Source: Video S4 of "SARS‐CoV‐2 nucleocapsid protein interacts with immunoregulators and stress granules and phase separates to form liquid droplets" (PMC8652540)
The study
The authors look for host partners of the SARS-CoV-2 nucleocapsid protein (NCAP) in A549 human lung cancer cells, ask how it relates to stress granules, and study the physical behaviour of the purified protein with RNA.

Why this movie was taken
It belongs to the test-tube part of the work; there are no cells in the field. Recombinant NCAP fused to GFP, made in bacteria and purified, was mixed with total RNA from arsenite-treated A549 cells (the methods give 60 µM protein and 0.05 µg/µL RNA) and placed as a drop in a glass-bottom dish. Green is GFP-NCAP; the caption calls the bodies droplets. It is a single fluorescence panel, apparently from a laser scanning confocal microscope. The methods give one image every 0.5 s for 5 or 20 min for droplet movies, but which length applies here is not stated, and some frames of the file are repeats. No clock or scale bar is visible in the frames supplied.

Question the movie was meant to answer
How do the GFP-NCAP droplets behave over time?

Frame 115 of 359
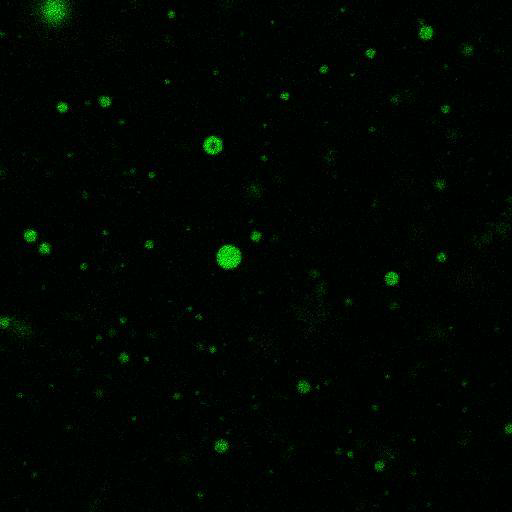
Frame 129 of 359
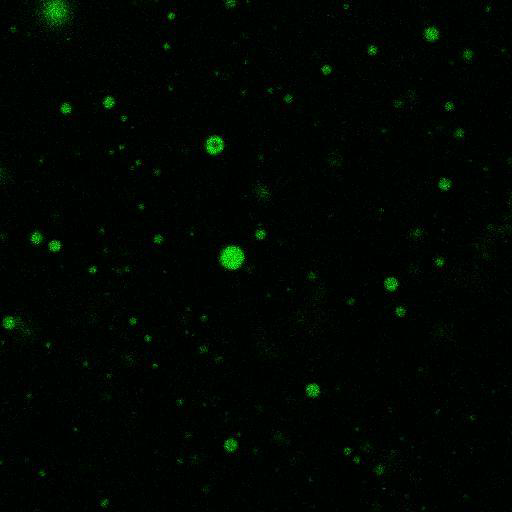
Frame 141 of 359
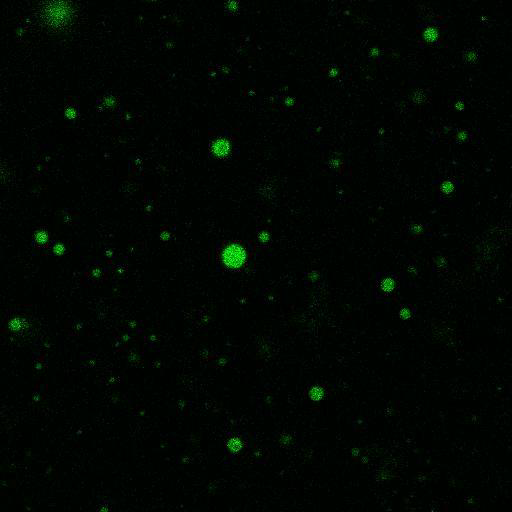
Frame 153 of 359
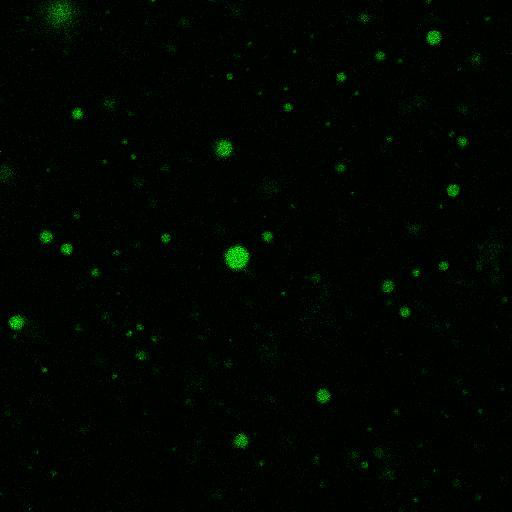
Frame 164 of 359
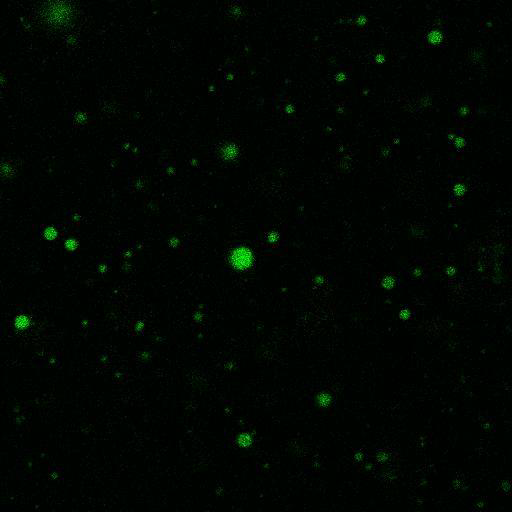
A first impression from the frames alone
A GFP-NCAP-poor core in one droplet, while a larger in-focus neighbour is filled. Seen: a mid-sized droplet has a core about half as bright as its rim, which vanishes and returns in step with the droplet's width. The larger droplet just below it is in focus at the same time and evenly filled. Size and focus alone therefore do not decide which droplets are hollow. In other systems, protein-RNA condensates can form vacuoles or vesicle-like shells when the RNA/protein balance shifts, or can trap dilute solution. Inference: the two droplets differ in composition or history, for example trapped buffer after a merger or an RNA- or G3BP1-rich inner phase. The background does not explain hollow droplets.

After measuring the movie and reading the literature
Bubble-like holes inside mixed viral-protein and host-protein droplets
In one film, three droplets of the coronavirus nucleocapsid protein hold clear pockets poor in that protein; in the two where the red companion film can be read, the pockets are also poorer in the host protein G3BP1, so they look like ordinary trapped-liquid bubbles, although their content was not tested.

What could not be tested comes first: RNA was not labelled, there is no z-stack or soluble dye, and red is close to clipping. The content and origin of the dark cores are therefore inferred.

The dark core itself is real. The droplet enters the focal section near frame 76 looking filled; from about frame 86 its middle darkens, to 47% of the rim in the frame 115-139 average, and it fills in again as its outline shrinks after frame 140. Core depth follows apparent width (Spearman -0.92), as expected when a section sweeps through a closed cavity. Green is not clipped there, and other sharp droplets of similar width are filled.

Two points change. First, this is not one odd droplet: three droplets in this field have clear holes and one has a faint one. The opening frames, not given to the first reader, show a much larger droplet with about five moving holes; another appears near the end; and the 'filled' neighbour has a faint off-centre dip in frames 84-123 (0.83 and 0.87 in odd and even frames). Second, S4, S5 and S6 are one recording of a mixed GFP-NCAP/RFP-G3BP1 sample, so G3BP1 can be looked at directly.

Red dims clearly in two of the four: to 74% of the rim in the main droplet and to 79% in the late one. In the other two red is nearly flat, but clipped. A core richer in G3BP1 than its rim is thus not supported. Partial retention is open: red dips are shallower than green throughout, and some fits prefer 25-50% residual red, while a thicker red section or clipping gives the same. A simulated empty cavity of radius 3-4 pixels reproduces the green profile within 2.5-3.4 grey levels; a half-filled one does worse.

The best explanation, at about 75%, is a vacuole: dilute phase enclosed in a liquid droplet. No birth, merger or loss was seen apart from passage through focus, and no independent movie repeats it; S9/S11 is too clipped to count as a negative.

The paper's text, in the parts read, does not discuss this, but Fig. 6C shows a droplet with dark spots in both channels beside a filled one, and Fig. 6B a G3BP1-only droplet with a dark centre. Vacuoles in condensates are an established class (opened; a check, abstracts). What remains is a modest new case from one field, and a warning: S4 is not an NCAP-only sample, and S9 matches the green channel of S11.

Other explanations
1. G3BP1-rich core. Not supported: red falls in the core in the 2 of 4 droplets that can be read and in Fig. 6C. Red at matched green is higher in the core (170 at G 80-95) than at the droplet edge (131) and somewhat higher than in defocused filled droplets (144-156; next bin 178 vs 165-173). A thicker red section may explain this; partial G3BP1 retention is not excluded (see novel case). Enrichment above the rim: ~3%.
2. RNA-rich, protein-poor core. Untestable: no RNA label. ~10%.
3. Optical or detector artefact. Unlikely for the main droplet: similar-width filled droplets, off-centre and multiple holes, no green clipping. ~2%.
4. Hollow and filled neighbours differ in composition. Not established either way; the neighbour has a faint hole itself, so differing cavity size and position is enough. The cause of the difference is untested.

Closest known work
Nearest opened: PMC10275875 (in part): vacuoles, defined as dilute internal inclusions, in DNA nanostar droplets. Same morphology; differs in material and in being enzyme-driven. Its reference list names Banerjee 2017 and Alshareedah 2020 (substructure and hollow condensates in RNA-protein droplets), not opened.
PMC8652540 (opened): same study; figures show holes, text silent.
PMC8368218 (opened): N protein effect on G3BP1/2 phase separation; passages returned mention no holes; figures not seen.
PMC8894376 (not opened; abstract opening): hollow condensates when RNA is added to prion/alpha-synuclein coacervates.
PMC13001306 (not opened; abstract opening): simulated protein-RNA vesicles.
PMC7820290 (not opened; abstract opening): N condensates recruit G3BP1 in cells.
Left as new: only a measured two-channel description of such holes in NCAP/G3BP1 droplets, from one field.

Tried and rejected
Green clipping: absent in the hollow droplet. Size alone: similar-width droplets are filled. G3BP1 enrichment: red dims in the 2 readable droplets; in the 2 clipped ones red is nearly flat and cannot decide. S9 as a negative: zero central cores in 159 detections, but display clipped and 39 of 295 shallow dips (0.73-0.80) unresolved, so it is not a valid negative. Residual red in the core: degenerate; a larger assumed axial blur also worsens the green empty-core fit (rms 5.9-8.0). Repeated frames: none pixel-identical; frame 359 is cut off.

